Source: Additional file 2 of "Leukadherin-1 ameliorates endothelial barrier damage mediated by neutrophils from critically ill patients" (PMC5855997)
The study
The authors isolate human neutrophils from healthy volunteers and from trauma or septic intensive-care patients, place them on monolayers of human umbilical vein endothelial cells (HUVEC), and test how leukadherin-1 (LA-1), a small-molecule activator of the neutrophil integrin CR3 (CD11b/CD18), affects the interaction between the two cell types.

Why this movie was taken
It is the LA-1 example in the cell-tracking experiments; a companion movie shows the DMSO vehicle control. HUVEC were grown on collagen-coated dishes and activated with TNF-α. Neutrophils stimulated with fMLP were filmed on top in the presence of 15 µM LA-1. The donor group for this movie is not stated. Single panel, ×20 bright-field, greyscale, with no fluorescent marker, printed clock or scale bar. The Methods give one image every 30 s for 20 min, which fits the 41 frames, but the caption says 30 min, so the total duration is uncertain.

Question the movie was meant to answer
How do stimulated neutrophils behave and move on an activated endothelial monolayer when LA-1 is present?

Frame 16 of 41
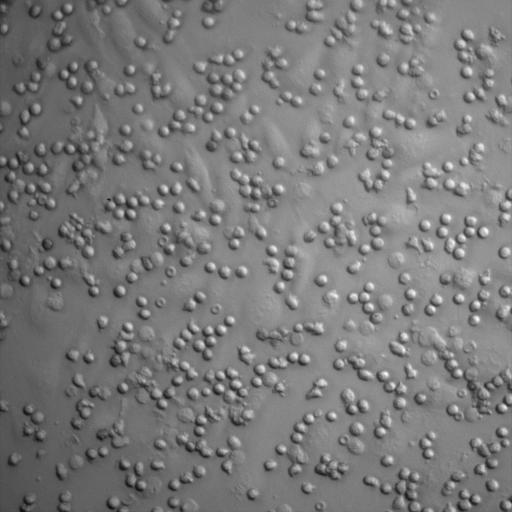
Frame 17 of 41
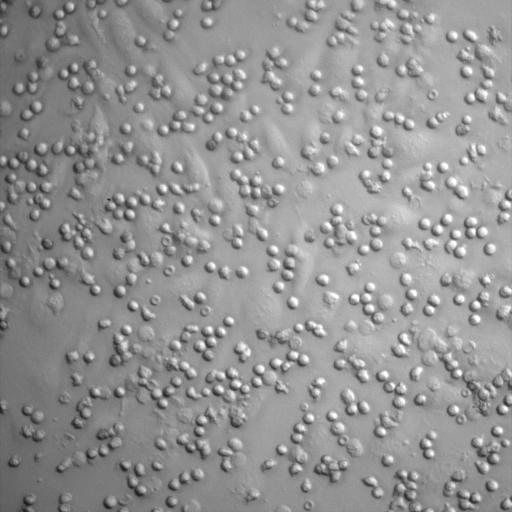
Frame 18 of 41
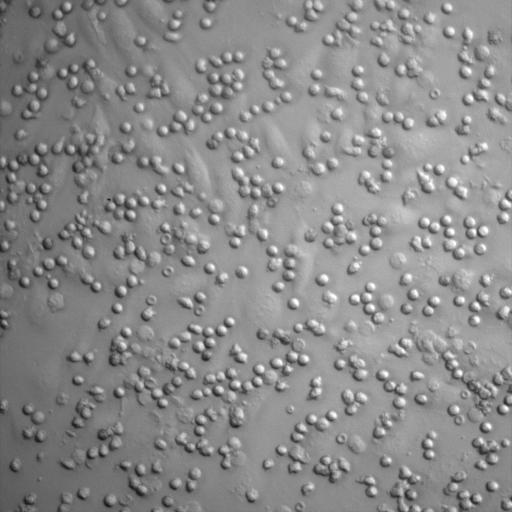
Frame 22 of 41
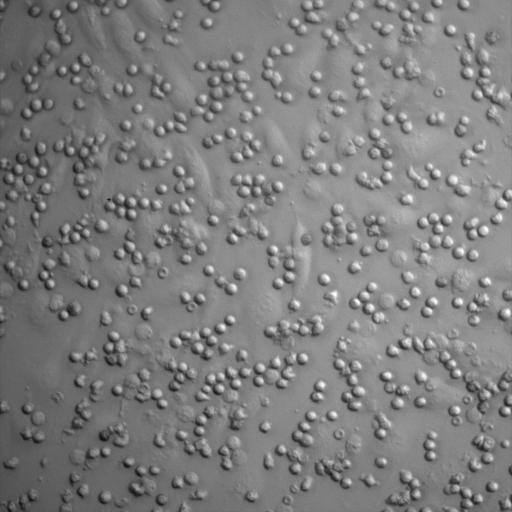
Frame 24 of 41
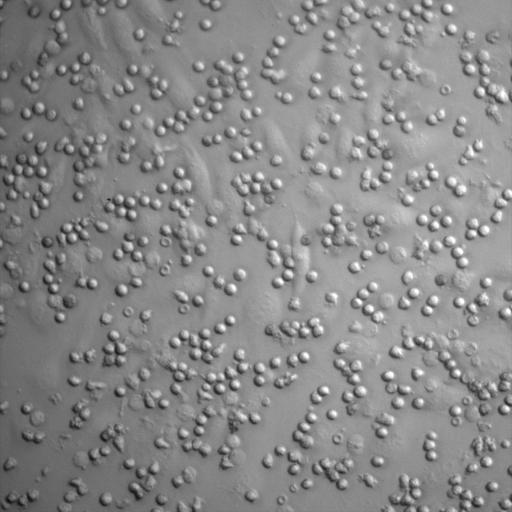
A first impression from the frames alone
One HUVEC narrows into a high-relief spindle with a beaded trailing thread while other endothelial swellings barely change. Seen: a faint, broad swelling gradually sharpens and tapers. A thin thread extends from one tip, with small bead-like spots at or beyond its end in several late frames. The change is fastest up to about frame 29, and other elongated swellings sharpen little, which argues against a general focus shift. Known: TNF-α and neutrophil contact can raise endothelial RhoA/ROCK contractility, and retracting cells leave integrin-anchored fibres. Inference: this HUVEC is contracting and may be losing its neighbours, which could open a local gap. Dying, or a loosely attached cell drawing itself in, are alternatives.

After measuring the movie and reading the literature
One endothelial cell narrows into a raised spindle
In one film of a vessel-lining cell sheet covered with neutrophils, a line along the flank of one cell swings inward while that cell becomes a sharper, raised spindle; why it does so, and whether a gap opens, cannot be told from the film.

First, what could not be tested. The film has no membrane, junction, collagen or viability label, no neutrophil-free control and no inhibitor. Contraction by RhoA/ROCK, a role for neutrophils or LA-1, cell death, and a gap are all untested. What follows concerns one cell in one of two movies.

Near the centre of the LA-1 field a faint endothelial swelling becomes a sharp, raised spindle. Its brightness over background rises from about 0.06 at frame 17 to 0.23 at frame 29 and 0.35 at frame 39. A thin line along its upper right flank, visible from frame 1, sweeps inward by 16-19 pixels, about 12-15 um on an assumed neutrophil scale. Nine clean edges on five other endothelial cells, two here and three in the DMSO film, moved at most 6 pixels. Focus alone cannot produce that displacement, although a slow rise in global sharpness may add a little to the contrast.

Several measurements limit the claim. The width of the bright ridge does not fall, and the mid-body edge moves only 3-4 pixels overall, so narrowing is shown only for the upper taper. Footprint area was not measurable. One of the controls also moved 6 pixels at one row. Texture change at the target is not exceptional for this crowded field. Two other small bodies sharpen late but are surrounded by neutrophils, so it cannot be said that no other cell changes.

The first description also needs correcting. Movement begins before frame 16. The thread is continuous with the older flank line. At least one 'bead' is a loose speck wandering around the tip, which removes the support for a beaded retraction fibre.

One-sided retraction is the best reading, about 60%; ordinary shape change or a spreading neighbour is about 25%, early death about 10%, and focus about 5%.

The DMSO film has no matching spindle; one cell there becomes raised and then covered by neutrophils. One field per condition allows no treatment comparison.

The source paper, read through with all four figures, reports neutrophil tracks, bulk resistance, transmigration and fixed-time collagen exposure, not single endothelial cells. The nearest paper opened, PMC12454053, already describes TNF-driven HUVEC elongation and gaps with molecular labels. This film adds one unlabelled example of a known kind. A useful test would film VE-cadherin and collagen exposure with and without neutrophils.

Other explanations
1) Ordinary shape change or migration in the sheet, or a neighbour spreading over the area: about 25%. For: the line is there from frame 1 and may be a shared junction; another boundary moves at row 200; ridge width does not fall. Against: relief rises several-fold. Not excluded.
2) Early death or detachment: about 10%. For: raised look. Against: no blebbing, rounding or loss by frame 41; no viability dye.
3) Focus or illumination alone: about 5%. For: slow rise in global sharpness. Against: 16-19 px displacement, with at most 6 px at controls.
4) Beaded retraction fibre (a sub-claim, not an exclusive rival): the bead evidence fails because a speck roams; an anchored fibre at the tip is neither shown nor excluded.

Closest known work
Nearest, opened at passages: PMC12454053. TNF-alpha drives HUVEC shape change including elongation, with MLC rephosphorylation, stress fibres and intercellular gaps used by neutrophils. Same: cell type, stimulus, neutrophils, elongation. Differs: hours, labelled, population-level, no LA-1. What is left as new: only one unlabelled example of flank movement within a 41-frame film in an LA-1 field.
PMC12053001 (opened at passages): neutrophils on TNF-activated HUVEC, stress fibres weaken junctions and gaps form; focus on pores, not whole-cell narrowing.
PMC4057230 (opened at a passage): septic neutrophils and endothelial barrier loss; the passage only cites endothelial contractility in other work.
PMC9332277 (not opened; search abstract): neutrophil elastase raises F-actin, MLC phosphorylation and permeability.
PMC4749947 (not opened; search abstract): directional contraction of HUVEC on micro-posts.

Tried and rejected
Automatic gradient-change maps and patch distribution: not discriminating, since settling neutrophils dominate. Time-averaged gradient series in a check: discarded (zero sigma on the time axis mixed in raw intensity). Edge tracker at rows 228-255 of the target: jumps onto neutrophils. Of 16 control edges tracked in a check, 7 were discarded: three LA-1 edges had no usable gradient (nets -3, +1, +1), and four DMSO edges were crossed by neutrophils or too weak (nets -6, 0, +24, +5; the +24 tracks a neutrophil in the kymograph). Box gradients for other LA-1 cells were contaminated by neutrophils.

